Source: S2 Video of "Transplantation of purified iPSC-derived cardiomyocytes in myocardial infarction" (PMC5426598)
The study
The authors differentiate mouse induced pluripotent stem cells (iPSCs) into cardiomyocytes in suspension culture, select them with the antibiotic Zeocin (resistance gene under the cardiac alpha-MHC promoter, selection from differentiation day 7 to 14), and inject the resulting aggregates, called "cardiac bodies", into infarcted mouse hearts to test engraftment and heart function.

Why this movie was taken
Before transplantation the aggregates are labelled so that they can be found later in tissue. It shows cardiac bodies in vitro after staining with Vybrant CFDA SE, an intracellular, vitality-sensitive tracer (green). The iPSC line also carries an Oct4-eGFP reporter, meant to mark undifferentiated cells; the green here is attributed to the tracer. Single fluorescence view, no panels; the rounded green objects are cardiac bodies. The paper gives a typical size of 100-200 µm on day 14. No scale bar or clock is printed; the frame interval and the time since staining are not stated.

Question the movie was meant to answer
What is the state of the cardiac bodies after tracer staining, how is the label distributed, and do the aggregates show any movement or change over time?

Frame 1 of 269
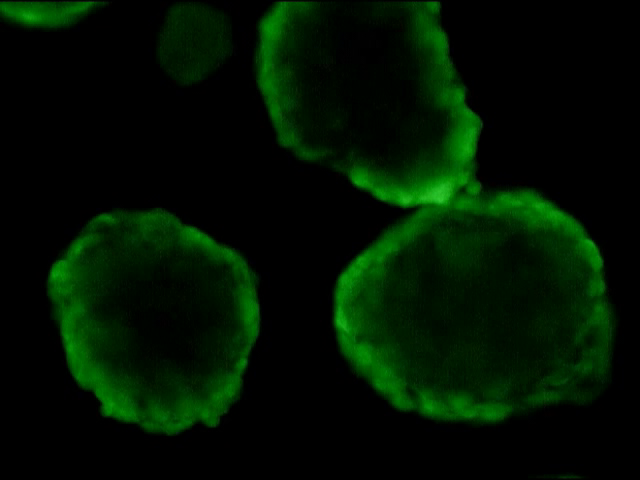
Cardiac bodies are compact aggregates of mouse iPSC-derived cardiomyocytes that survived Zeocin because their alpha-MHC promoter was active. In such aggregates, calcium transients drive sarcomere shortening, and gap junctions can spread excitation so that the whole body beats together. CFDA SE diffuses into cells, where esterases remove its acetates and the fluorescent product couples covalently to intracellular proteins, so signal requires enzyme activity and retention by a reasonably intact membrane. The movie can test where the tracer went and whether the labelled bodies still move.

Here the outer cells of the three large bodies have converted and kept the tracer, forming a bright, lumpy rim about one to a few cells deep around a dim interior. Probably the surface cells took up and trapped the reactive dye before it could reach deeper layers. Light loss in thick tissue, or a core that is dead or hollow, could give the same picture, so the dark centre is not evidence of death. Two bodies touch at their rims, but contact alone does not show fusion or electrical coupling. A smaller, uniformly faint body may be weakly labelled or caught near its surface or out of focus. Cell-rich, intact rims suggest viable outer layers; whether they beat cannot be judged from one frame.

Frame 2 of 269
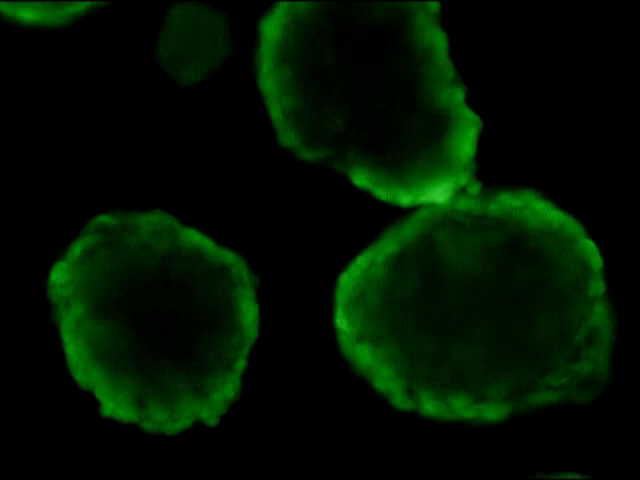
The isolated cardiac body contracts slightly in this step, the first sign that labelled bodies may be beating. The part of its rim facing the touching pair and the upper edge of the field draws inward, and its outlined area falls by about 0.9%, while the touching pair holds still. An aggregate that gets smaller, rather than just shifting, is what cardiomyocytes would produce when a calcium transient makes their sarcomeres shorten together. A tilt or a small change of focus could shrink the outline too, so one step does not prove a beat.

The body just entering at the lower border shows more of its rim, which could be its own contraction or passive drift. The touching pair keeps the same contact; if its cardiomyocytes are active, they are probably between contractions here. The same surface cells keep their tracer through the movement, which is what covalently bound dye in intact cells should give.

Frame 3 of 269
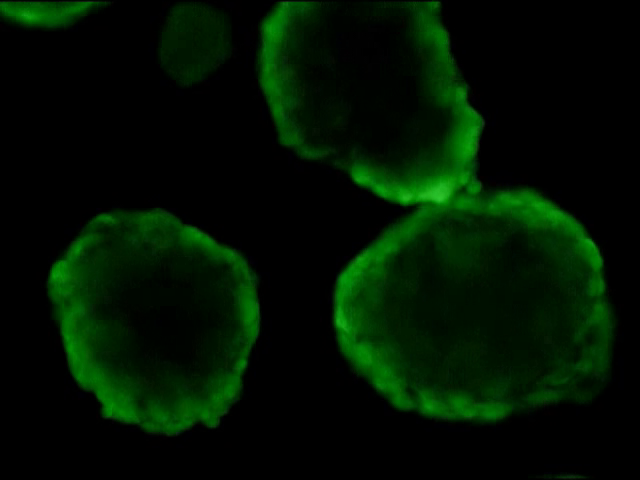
The upper cardiac body of the touching pair moves as the isolated body relaxes, so the two act at different moments. The upper body's free side rim, outer bulge and lower rim all shift the same way, by about 1% of its width, away from the isolated body and up from the partner. Opposite rims do not close on each other in the visible part, so this looks more like a displacement or tilt than shortening. Cardiomyocytes contracting in the part outside the view could pull it this way, but so could a nudge from the medium or a neighbour. Movement of the whole field is unlikely, because the isolated body instead regains its area, as a contracted aggregate would on recoiling.

The partner barely follows, so the contact probably transmits little force; this does not test electrical coupling. The body at the lower border has withdrawn again, undoing its earlier advance. That could be one beat or mere jitter, and only repetition would tell. The tracer stays in the same rim cells.

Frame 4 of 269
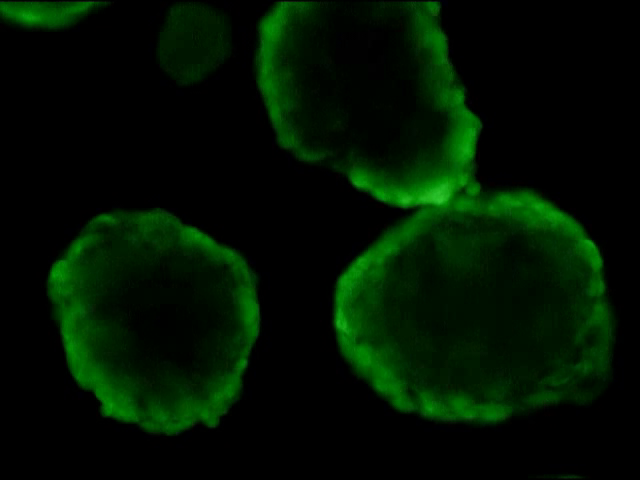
The upper cardiac body swings back, reversing the shift of the previous step. Its free side rim and its outer bulge both move toward the isolated body, and its lower rim settles down toward the partner. An out-and-back excursion of the same rim cells is what a beat would produce as cardiomyocytes shorten and then relax, so active contraction becomes more plausible and one-way drift less so. Still, the opposite rims move together and the visible width hardly changes, so the body is rocking rather than visibly shortening. Cardiomyocytes pulling outside this view or focal plane could probably cause that, but oscillating medium could too, and a single cycle does not establish a rhythm.

As the upper body comes down, the partner is displaced slightly the same way and turns a little, so the contact does pass on some push. The isolated body, which contracted two frames earlier, is at rest, which argues against a shake of the whole field. The rim cells keep their tracer, so the movement involves no visible loss of label or of surface cells.

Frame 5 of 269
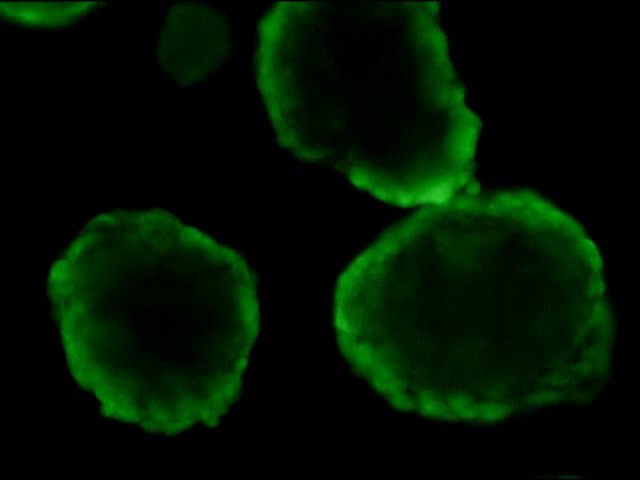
The cardiac bodies are at rest over this step. The upper body of the touching pair does not repeat its swing, its partner settles back to where it began, and the isolated body stays at its relaxed size. This fits cardiomyocytes lying relaxed between calcium transients, with each aggregate returning elastically to the same form after its excursion. So far the isolated body and the upper body have each made one out-and-back movement, at different moments, so contraction is more likely than a shared push by the medium; a rhythm would need repetition.

The contact between the pair also holds, and a small, rounded, tracer-positive cell or fragment beside it stays put, probably loosely attached to the surface. The partner's rim cells and its faintly labelled interior keep the same pattern, so there is no visible loss or spread of tracer.

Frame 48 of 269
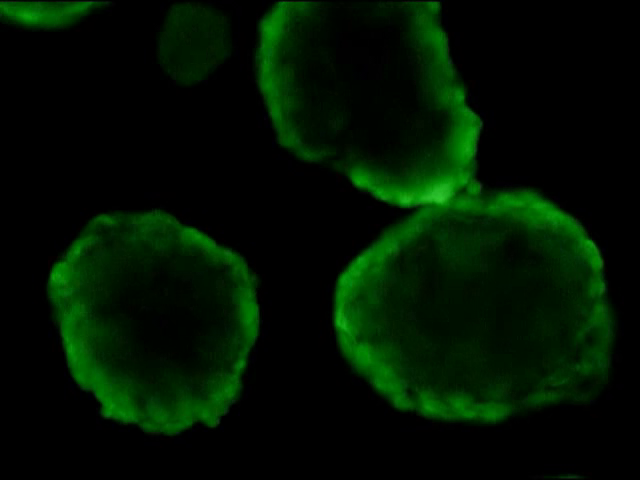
The cardiac bodies beat, each at its own rate. Across these 43 frames the isolated body contracts about every 4.6 frames, the upper body of the pair swings about every 4.2 and the body at the lower border advances about every 4.1. The partner makes a slower, larger excursion about every 15 frames, around frames 8, 23 and 38, lasting a few frames each time. A moving stage or medium would drive all of them together, so each aggregate probably has its own pacemaker cells. In frame 48 itself the isolated body is caught contracting, its outlined area about 0.5% below rest.

The two touching bodies keep different rhythms, so excitation in one does not regularly capture the other.

Between beats every body returns to the same form, with no net compaction, fusion or shedding; the pair keeps its narrow contact and the small rounded cell or fragment beside it is still attached. The tracer remains in the rim with no fading or inward spread, consistent with covalently bound product held in intact cells. The unchanged dim cores leave their viability unresolved.

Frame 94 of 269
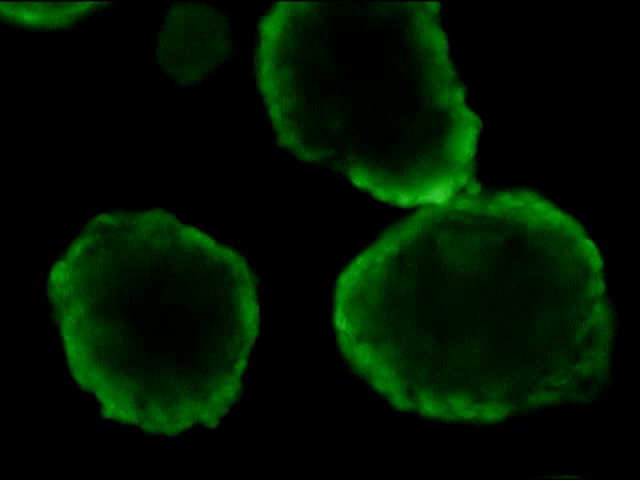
The cardiac bodies keep beating on their separate schedules, so their pacemaking is steady. Over these 46 frames the partner makes three excursions, around frames 53, 68 and 82, the same spacing as before, while the upper body touching it swings about every 4.2 frames and the isolated body contracts about every 4.6. The isolated body had contracted one frame before this one and has already relaxed, so its cardiomyocytes shorten and release within a frame or two.

The touching pair has neither widened its contact nor rounded up together, and the two rhythms have not converged. In other work, touching cardiomyocytes synchronised within dozens of minutes, while cardiac spheroids without direct contact and without compression beat independently (PMC8313529). The contact here is probably too small or too recent to couple them electrically. The small cell or fragment beside it is still attached, so adhesion withstands the repeated pull.

The tracer still marks the same rim cells, with no fading or inward spread. Once bound to proteins, the dye is generally too large to cross gap junctions, so this stable boundary says nothing about whether rim and core are electrically coupled.

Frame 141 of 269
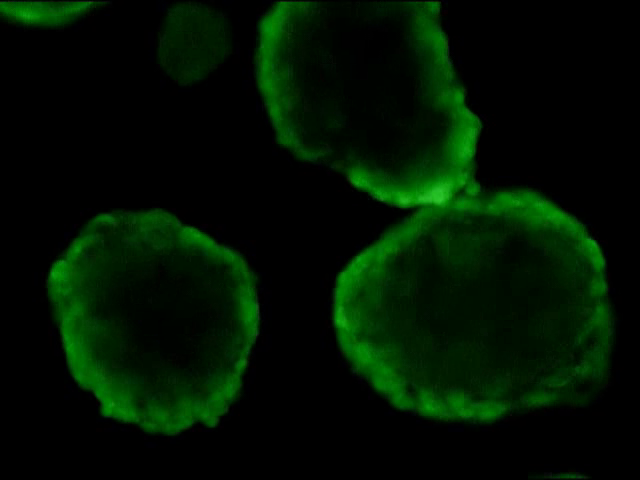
The partner is caught in mid-beat in this frame, after earlier excursions around frames 97, 112 and 127. Its flank away from the isolated body swings outward, while the side facing the isolated body and part of its lower rim draw inward. Most of this is a shift and slight turn of the whole aggregate, with some change of shape, so cardiomyocytes contracting on one side or out of the focal plane probably lever the body round; uniform squeezing is not seen. The isolated body and the upper body are not contracting at this moment, so nothing common to the field is moving them.

The bodies at the lower border and at the upper corner are also displaced, both the same way. They repeat at different intervals, about 4.1 and 3.8 frames, so this agreement is a chance coincidence of two rhythms and not a shared push.

The isolated body keeps the same surface cells, the pair neither fuses nor parts, and the small cell or fragment beside the contact remains attached. The tracer shows no fading, and the faint signal inside the partner stays patchy without filling in, as expected for protein-bound dye held within cells.

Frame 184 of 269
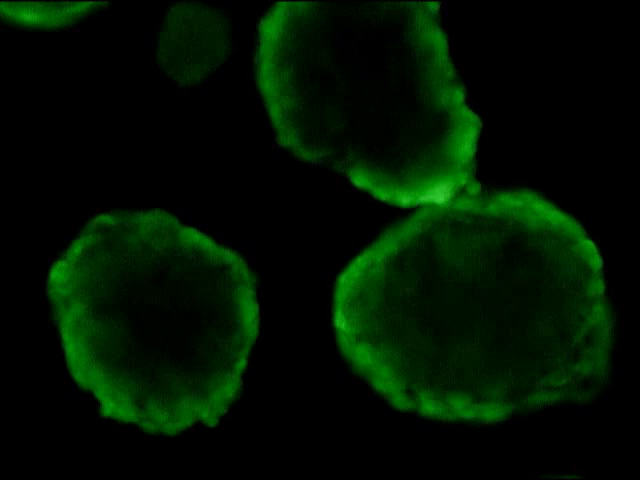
The partner and the upper body are between beats here, while the isolated body is only slightly drawn in. After 43 more frames all still follow their own intervals: the partner's excursions came around frames 142, 157 and 171, and the isolated body and the upper body kept contracting or swinging about every 4.6 and 4.2 frames. An unchanged interval means the pacemaking is neither slowing nor speeding up, and that this illumination and labelling have not visibly disturbed it.

The body at the lower border shows only a trace of rim and the one at the upper corner reaches a little further into view. Those are their resting positions between beats. The isolated body keeps its lumpy surface cells, the touching pair keeps its narrow contact, and the small attached cell or fragment is still there, so adhesion has held through dozens of contractions.

The tracer stays in the rim cells without loss or inward spread. It reports enzyme activity and dye retention rather than cell type, so it cannot show which labelled cells are cardiomyocytes, and any Oct4-eGFP signal would be hard to separate from it.

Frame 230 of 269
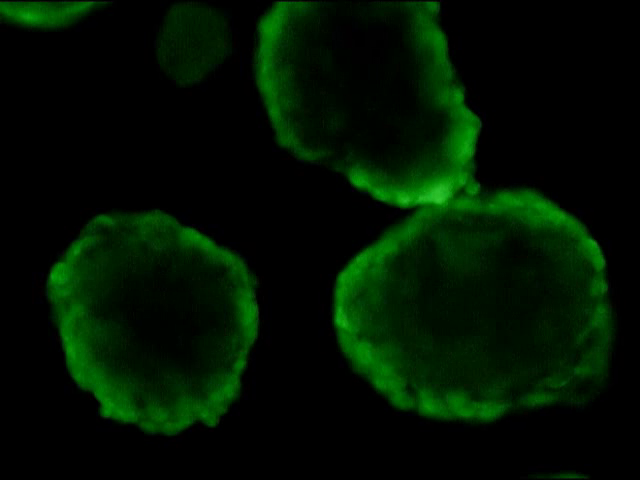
The partner and the isolated body contract in the same frame, by chance. The isolated body's outlined area is about 0.85% below rest, and the partner is at the height of a beat, its outer flank swung outward while part of its lower rim is drawn in. The two do not share an interval, so they overlap only occasionally. The body at the lower border also shows more rim because it too is in one of its beats. The touching upper body is not in an excursion, so the partner's contraction does not bring it along even though their rims meet.

The partner's outer layer is not equally compact all round. On the side away from the isolated body, its labelled cells form a looser, fainter layer with small dark gaps, whereas elsewhere they make a dense rim. These cells may be less tightly joined, or separated by unlabelled cells or matrix; a sloping surface leaving focus could look similar. The rim beside this layer is among the parts that move most in each partner beat, yet the layer neither peels off nor closes up, so adhesion there is enough to withstand it.

Between beats there is still no net compaction, fusion or shedding, and the tracer sits in the same rim cells.

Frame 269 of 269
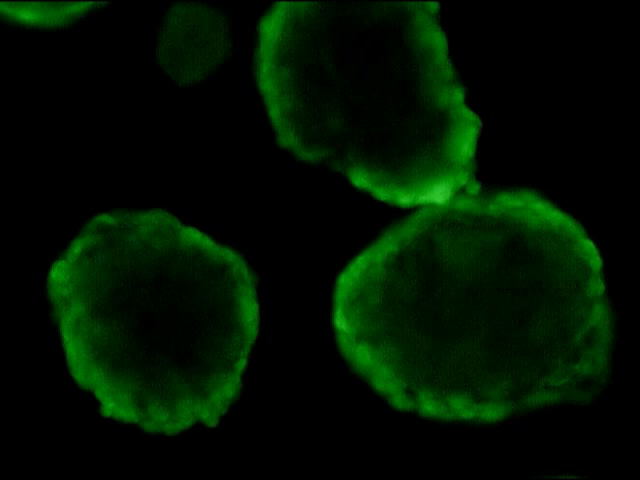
The cardiac bodies end the movie still beating and otherwise unchanged. Since frame 230 the partner has beaten around frames 246 and 260, and the upper and isolated bodies have kept their faster, separate intervals. In this last frame all three are near rest. The body at the lower border has shrunk to a trace again after advancing two frames earlier, its usual pattern.

There is no net compaction, fusion or shedding, and the tracer remains in the same rim cells at the same level as at the start. The partner's looser outer layer is still attached and its dark gaps are no wider, so repeated contraction has not loosened it.

Overall, the outer cells have active esterases, keep their dye and stay joined as intact aggregates, which suits later tracing in tissue. The labelled aggregates also contract rhythmically and independently, so staining has not stopped them beating. What remains open is the viability of the dim cores and which cells set each rhythm. The touching pair has not come into step, so there is no sign of effective electrical coupling across the contact.

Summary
Cardiac bodies are aggregates of alpha-MHC-selected cardiomyocytes, held together by adhesion. Their outer cells convert the CFDA tracer with esterases and keep the protein-bound product, giving a labelled rim around a dim interior. From frame 1 to frame 269 (real time unstated), the three large bodies return to the same resting shape, surface cells and label after every movement. The touching pair neither fuses nor parts, and nothing is visibly shed.

On this stable background the bodies beat, each at its own steady interval: about 4.2 frames for the upper body of the pair, 4.6 for the isolated body, 14.8 for the partner, and 3.8 and 4.1 for the two bodies at the edges of the view (assuming no beats fall unseen between frames). The isolated body's outlined area falls by about 0.6% on average at each contraction, as in frames 2, 48 and 230. The upper body mostly shifts by about 1% of its width and back, as in frames 3–4. The partner's slower beats, as in frames 141 and 230, are a shift and slight turn with some change of shape.

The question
The movie answers most of it. Label distribution is clear: tracer is concentrated in the outer cells throughout, with rim and core signal changing by only about 1–2% at most from start to end. Enzyme activity, dye retention and continued beating support viable outer layers after staining, while the condition of the dim cores remains unknown. Movement is rhythmic. Its different, unchanging intervals rule out a shared stage or medium movement as the cause and make spontaneous contraction by far the likeliest explanation. Calcium and sarcomeres are not reported, and a rate per minute cannot be given without a frame interval. There is no lasting change.

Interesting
First, the two touching bodies keep different rhythms whose relative timing drifts, so neither regularly captures the other. The partner is pushed and turned slightly when the upper body swings, so some force crosses the contact without effective electrical coupling. I am confident of the rhythms, less so of the reason. Elsewhere, touching cardiomyocytes synchronise within dozens of minutes (PMC8313529), and heart-cell spheroids fused into one electrical unit within about 7 hours (PMC5929561), so contact here may be recent or blocked by non-myocytes. Calcium imaging of both bodies over hours, with connexin-43 staining at the contact, would test this. The small faint body moves at the upper body's interval although a gap separates them in view, so they may be linked outside the focal plane; a focal stack would show it.

Second, tracer may reach only the outer cells. If so, grafted core cells would go undetected later. The rim pattern is certain, but its cause is not, since optical loss or dead cores could contribute. Sectioning bodies after staining, with a death marker, and flow cytometry of dissociated cells would separate these.

Third, part of the partner's outer layer is fainter and gapped in every frame checked, from 1 to 269, and the rim beside it moves strongly inward in each partner beat. It could be a looser layer of non-myocytes or matrix, though a sloping, defocused surface is possible; confidence is low. Focal stacks with troponin, vimentin and collagen staining would help.

